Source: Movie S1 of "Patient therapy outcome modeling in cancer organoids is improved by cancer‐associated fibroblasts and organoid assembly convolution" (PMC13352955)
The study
The authors built a biobank of organoids from patients' pancreatic, colon and gastric tumours, tested drugs on them with and without cancer-associated fibroblasts, and developed a live-imaging test, the Organoid Convolution Assay, which tracks cells and multicellular objects over time.

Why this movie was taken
It is the pancreatic cancer example of the assay. Human organoids were enzymatically dissociated to a single-cell suspension, plated on top of a basement membrane extract layer and covered with organoid medium containing 10% extract. No drug treatment is described for the assay; the caption mentions no fibroblasts. The patient line is not given. Single panel, no fluorescent marker: bright-field Z-stacks, processed into one greyscale image per time point (bright objects on a dark background). The assay records the first 24 h of culture; the frame interval is not stated and no clock is printed. The scale bar has no printed length; it is 20 µm in the matching figure, so probably here too.

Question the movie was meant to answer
How do the number, size, movement and spacing of cells and cell groups behave over time after plating?

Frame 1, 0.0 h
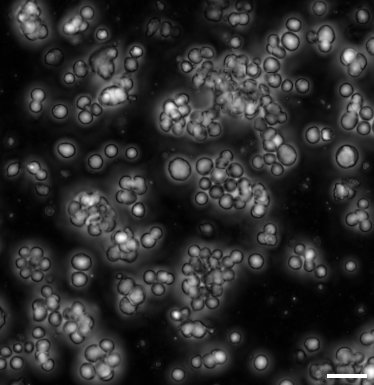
These are pancreatic cancer epithelial cells from a patient's organoids, stripped of their neighbours by enzyme and settled on a soft, laminin- and collagen IV-rich basement membrane extract. In intact organoids, cadherin junctions hold such cells together and integrins anchor them to matrix, with a cortical actomyosin network setting their shape and tension. Dissociation disrupts these contacts, so survivors must re-form them, and carcinoma cells differ in how well they tolerate detachment. The assay asks whether cells stay solitary, move, die, divide, or gather into multicellular objects, which could arise by aggregation as well as by clonal growth.

At this point most cells are rounded with smooth, distinct outlines, as expected when cortical tension dominates and adhesion is weak. Many are single or paired, but others already sit in loose, grape-like groups, including a ring of cells around a central one. Because each cell keeps its own contour, these groups look touching rather than compacted. They probably combine incomplete dissociation with contacts made during settling; one frame cannot separate the two. Cell size varies widely, consistent with a heterogeneous tumour population. A few dim, crumpled bodies and the ragged material within the largest clump may be damaged cells, but without a viability marker that remains a guess.

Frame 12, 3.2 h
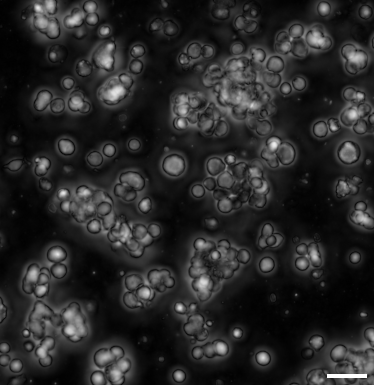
The cells are mostly assembling by contact: neighbouring groups meet and join, and some tighten. Within 3 h the large group left of centre links through a smaller cluster to a former pair, forming one chain, and the two groups below it come together. That is too fast for clonal growth to explain, and I see no clear division. Elsewhere the ring around a central cell collapses into a few elongated bodies, and a doublet's boundary fades into one smooth outline. This resembles early compaction, in which cadherin contacts spread and cortical tension falls at the interface, though overlap in the projected stack could also hide borders.

Isolated cells mostly stay round and shift little, whereas one pair travels about one and a half cell widths toward the collapsing ring without separating. Fixed specks nearby barely shift, so this is real movement: the cells are crawling or being pulled through the soft matrix. One solitary cell at the left, already drop-shaped at the start, draws out thin processes at both ends, suggesting that it has begun to grip the matrix.

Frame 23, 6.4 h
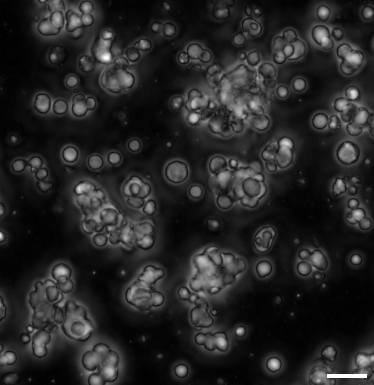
The groups now shift from gathering to compacting. Below centre, separate cells blend into one lobed mass with a smoother edge, and the neighbouring foursome flattens along a broad shared interface while merging with the cluster beside it. The long chain shortens as its far end draws inward. This fits spreading cadherin contacts and actomyosin pulling across the aggregate, so that cell–cell adhesion outweighs each cell's own surface tension.

Several groups now show round bodies inside a larger outline. A trio right of centre holds two by 4.3 h and closes into one oval by about 5.5 h, and the upper-right group gains a small body where two cells meet at 5.5 h. These may be new lumens: in pancreatic and MDCK spheres, lumens can nucleate where cells adhere (PMC12238380). A vacuole, a cell lying above, or a neighbour being engulfed, as in entosis of other detached carcinoma cells, could look the same.

Most isolated cells stay round and undivided, even with neighbours close by, so joining probably needs actual contact. The spindle-shaped cell has rounded up beside a neighbour that one of its processes had reached, so its grip on the matrix, if real, was transient.

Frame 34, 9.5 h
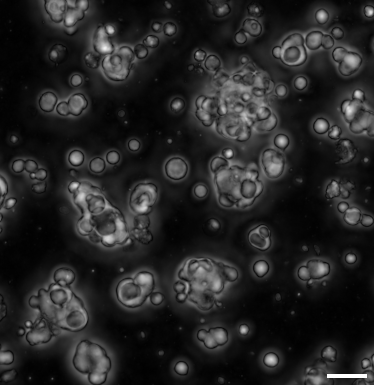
The aggregates keep contracting into fewer, smoother bodies, and the first of them begin to hollow. The two lower-left groups fuse under one outline by about 8 h, the mass below centre reels in its satellite cluster, and the chain shortens and thickens, as expected if actomyosin pulls through newly strengthened junctions. Inside the chain a round compartment roughly doubles in width between 5.5 and 9.0 h, becoming larger and dimmer than any nearby cell. The upper-right group's inner body widens until about 7.8 h, pressing the surrounding material into a crescent, and then holds its size. Growth on this scale is unlike a swallowed neighbour, so fluid entering a lumen or a large vacuole is now more likely than entosis.

Compaction also leaves some cells out. Right of centre, a small group rounds into one oval while a bright, spherical neighbour separates from it; that cell probably adhered too weakly to be drawn in. Two dull, crumpled bodies are left at the chain's former end, perhaps damaged cells.

A large solitary cell at the right collapses between 7.2 and 7.5 h, within one frame interval, into a dim, granular remnant that does not recover. This suggests death with membrane rupture. Other isolated cells mostly stay round and intact, so isolation alone is not rapidly lethal.

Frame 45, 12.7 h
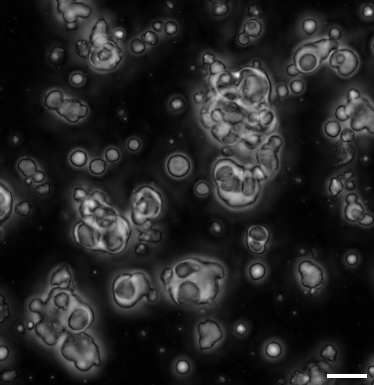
Hollowing now spreads through the aggregates as they compact. In the group just below the largest clump, a tiny round compartment seen from about 10.4 h more than doubles in width by 12.1 h; by 12.7 h it has folded into two pockets, with only a thin partition before the neighbouring compartment. The mass below centre opens two similar spaces, and the chain resolves into several. Expansion this steady fits fluid-filled lumens, although large vacuoles are not excluded. In other ductal epithelia, re-polarised cells move ions into a shared apical space and water follows; in mouse pancreatic cancer organoids, blocking the sodium pump before lumens appear prevents them (PMC11269295). That is probably happening here, but no polarity marker confirms it.

The largest clump changes from ragged to smooth-edged with rounded compartments, so it is largely living. It also meets the oval group below. At upper right, a row of cells merges into an arm reaching the neighbouring group, and the lower-left mass touches the group beneath it by about 12.4 h. Most solitary cells stay round and show no comparable spaces.

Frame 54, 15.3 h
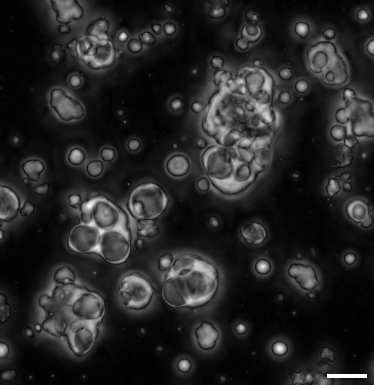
Fluid accumulation now dominates in many aggregates, while fusion and rounding continue. The multi-lobed group left of centre resolves into three large, rounded compartments, with its cellular material squeezed into bright wedges between them. Its upper neighbour inflates into a thin-walled cyst with a knob of material projecting inward, and leaves the crumpled bodies outside. This supports lumen expansion, probably by ion transport drawing in water against a sealed epithelial wall, though giant vacuoles are not excluded. Separate spaces within one aggregate suggest several lumen-initiation sites that have not coalesced.

The mass below centre swells one compartment quickly by 13.6 h, rounding its whole outline; internal partitions appear by 15.0 h, perhaps from folding or rotation. The two upper-right groups, touching by 13.9 h, keep a visible seam until about 14.7 h and share one smooth outline by 15.0 h, with their inner round bodies kept separate. The lower-left lobes also join as a second large space opens.

Most solitary cells remain small and round, so swelling is not simply a uniform osmotic response; it probably requires cell–cell contact.

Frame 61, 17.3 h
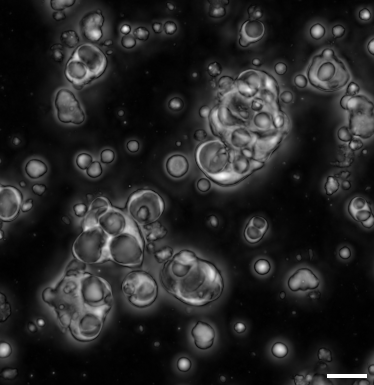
The aggregates are now remodelling their internal spaces while actively changing shape and partners. In the multi-lobed group left of centre, the three large compartments persist and another opens at its upper margin from about 15.6 h, so new spaces still form while neighbours stay separate. The mass below centre loses a partition by about 17 h and elongates; its compartments may be coalescing, although rotation could hide the wall. In the upper-right oval the larger space persists while the smaller one narrows to a slit at the margin without joining it, through emptying or tilting.

Adhesion can give way and form anew. The upper-left cyst pulls free of the lobe above between 16.5 and 16.8 h, keeping two clear compartments, and meets a round solitary cell on its other side, which flattens to a thin cap on its wall by 17.3 h. That cell is probably being incorporated. Left of the largest clump, two solitary cells instead touch by 16.5 h yet keep separate contours.

The lower-left mass draws in its tail, probably by actomyosin contraction, and moves against the group above. A small group at the right edge gains a second compartment from about 16.5 h, so hollowing does not require a large aggregate. The former trio right of centre already had two; they alternate between side-by-side and concentric views, as if the group were tumbling. Intracellular vacuoles remain possible in groups this small. Most solitary cells remain round and undivided.

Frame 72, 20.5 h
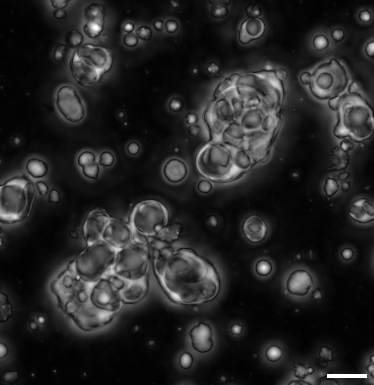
Fusion now outpaces inflation: three neighbours below the left of centre become one composite organoid. The small cyst-like group reaches the multi-lobed group by about 17.9 h and is joined by 18.5 h, while the lower-left mass closes the remaining gap; by 19.1 h they share an outer margin. Their compartments stay partitioned, so joining outer cell surfaces, probably through cadherin junctions and actomyosin pulling, does not require lumens to merge.

The round cyst above keeps its large space while its inward knob moves to the wall from 18.5 h, shrinks and ends as a bright body at the margin beside the debris, possibly a cell being extruded. At upper left, the solitary cell flattened on the cyst is no longer distinguishable from its wall by 17.6 h.

The right-edge group opens a large compartment within about an hour of 17.9 h, and it and the upper-right oval move together until they touch at about 20.5 h. The small two-compartment group still shows two spaces at 19.7 h, then one inside the other at 20.2–20.5 h, a view it has passed through before; this points to rotation, which is common in organoids (PMC7903752), rather than coalescence. A lobed group lower right rounds up without an obvious cavity, so compaction can occur without hollowing. Most solitary cells remain round and undivided.

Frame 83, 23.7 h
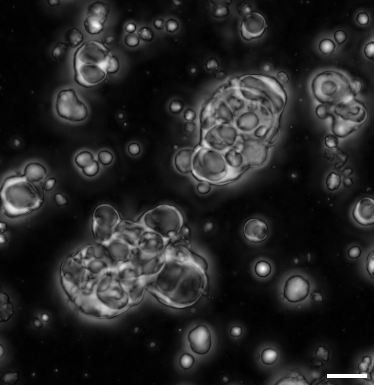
The aggregates finish the day by consolidating into fewer, larger organoids while their fluid spaces reorganise. The mass below centre presses against the composite organoid from about 21.7 h and joins it by about 22.6 h, and its main compartment stays large behind its own wall. Within the composite, the large central spaces give way to many smaller ones, mostly between 21.7 and 22.8 h, as its lower-left margin rounds. Their walls are probably folding or the cells rearranging under contractile tension, though rotation and overlap could contribute.

The right-edge group's large space also breaks up: it resolves into two between 21.1 and 21.7 h, and these keep narrowing to 23.1 h as the group tightens and comes under one outline with the upper-right oval. Fluid may have leaked as junctions rearranged, since inflating and then suddenly collapsing is known in other organoids (PMC7903752), but folding or turning would also fit.

The largest clump becomes smoother and gains a large, round solitary body, which touches its cyst by about 22.3 h and flattens against it. The left-edge group gains a similar contact. The small former trio shows its two spaces again from 21.1 h, so they had not merged. Most other solitary cells remain round and undivided, so assembly, rather than visible proliferation, accounts for most of the increase in object size over this first day.

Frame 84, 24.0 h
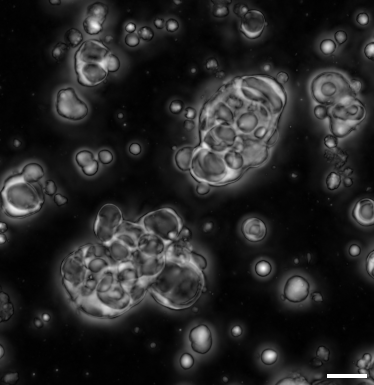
The organoids keep their partners over these last 20 minutes, but their walls and contents still shift. In the composite, the former below-centre mass stays attached while the partition across its large compartment fades and a rounded bulge stands out more at its outer margin; the upper-left bulge tilts without detaching. Cells are probably sliding and contracting around fluid that deforms easily, though rotation could also turn a partition out of view.

The small group right of the composite shows concentric rings again, as it has at intervals through the day between views of two adjacent spaces. This repeated alternation fits a small organoid tumbling in place with both compartments intact. The right-edge group keeps the small round space it has shown since about 23.1 h, so the break-up of its large compartment left at least one pocket.

The solitary body remains pressed against the largest clump without merging after about 1.7 h, so contact alone does not bring immediate integration. Most single cells remain round and undivided.

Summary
Dissociated pancreatic carcinoma cells rebuild organoids mainly by joining one another. At 0 h they are mostly round, single or in loose groups whose cells keep separate contours. By 3 h neighbouring groups link, too fast for growth to explain, and by 6–9 h they compact into smoother masses, probably as cadherin contacts spread and actomyosin pulls across them. Some cells stay outside, and one large solitary cell collapses between 7.2 and 7.5 h.

Compartments begin to swell inside a few aggregates from about 6 h, spread from about 10.4 h, and by 15.3 h many aggregates are cyst-like. Re-polarised cells are probably moving ions into sealed lumens with water following, although giant vacuoles are not excluded. From about 18 h the hollow organoids fuse while many compartments stay partitioned; a further mass joins the lower composite by about 22.6 h. Some large spaces break into smaller ones after 21 h, and one cyst detaches from a neighbouring lobe near 16.5 h, so neither large spaces nor adhesion are permanent. A small two-compartment group appears to tumble in place through much of the day. Most cells that remain solitary stay round, with no clear division.

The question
The movie answers partly. Multicellular objects become larger: the crowded groups at 0 h become two dominant organoids plus smaller ones by 24.0 h, the lower composite spanning over three scale bars. Joining accounts for most early enlargement, while compaction shrinks the occupied area by roughly 10–25% in the first 8 h; swelling adds from about 6 h and organoid fusion from 18 h. Groups translate, rotate, contract and merge, whereas most solitary cells move little. The larger cell-free gaps become about 40–60% wider by the end as neighbours are drawn together. Separate objects look fewer, but their count depends on how touching cells are outlined. Rates and cell numbers stay unsettled: this is one field without tracks or nuclear label, projection hides overlapping cells, objects cross the edges, and the scale is uncertain.

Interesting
1. Hollowing appears in groups, including small ones, but not in most solitary cells. Contact may permit polarity and a sealed lumen, as lumens can nucleate where cells adhere in pancreatic and MDCK spheres (PMC12238380). I am fairly confident of the association, less so that the spaces are lumens. Stain ZO-1, podocalyxin and F-actin; block E-cadherin; inhibit the sodium pump, which prevents lumens in mouse pancreatic cancer organoids (PMC11269295), or CFTR.

2. Organoids fuse while compartments remain separate, and some large spaces later break up. Outer-surface adhesion may be uncoupled from lumen coalescence, at least early; pancreatic spheres elsewhere end with a single lumen (PMC12238380). Persistent partitions are fairly clear; leakage is uncertain because folding or rotation could mimic it. Use 3D imaging with a membrane label and trapped fluorescent dextran, with and without myosin inhibition.

3. Organoids form by aggregation, and outcomes of contact differ: one solitary cell seems to be absorbed into a cyst wall within an hour of contact, at 16.8–17.6 h, while others are excluded, or touch without integrating. Many organoids may therefore be polyclonal, and early size a poor measure of proliferation. I am confident of aggregation; clonal mixing and the reason for exclusion are untested. Mix differently labelled cells, vary plating density, and add EdU, viability and E-cadherin markers.

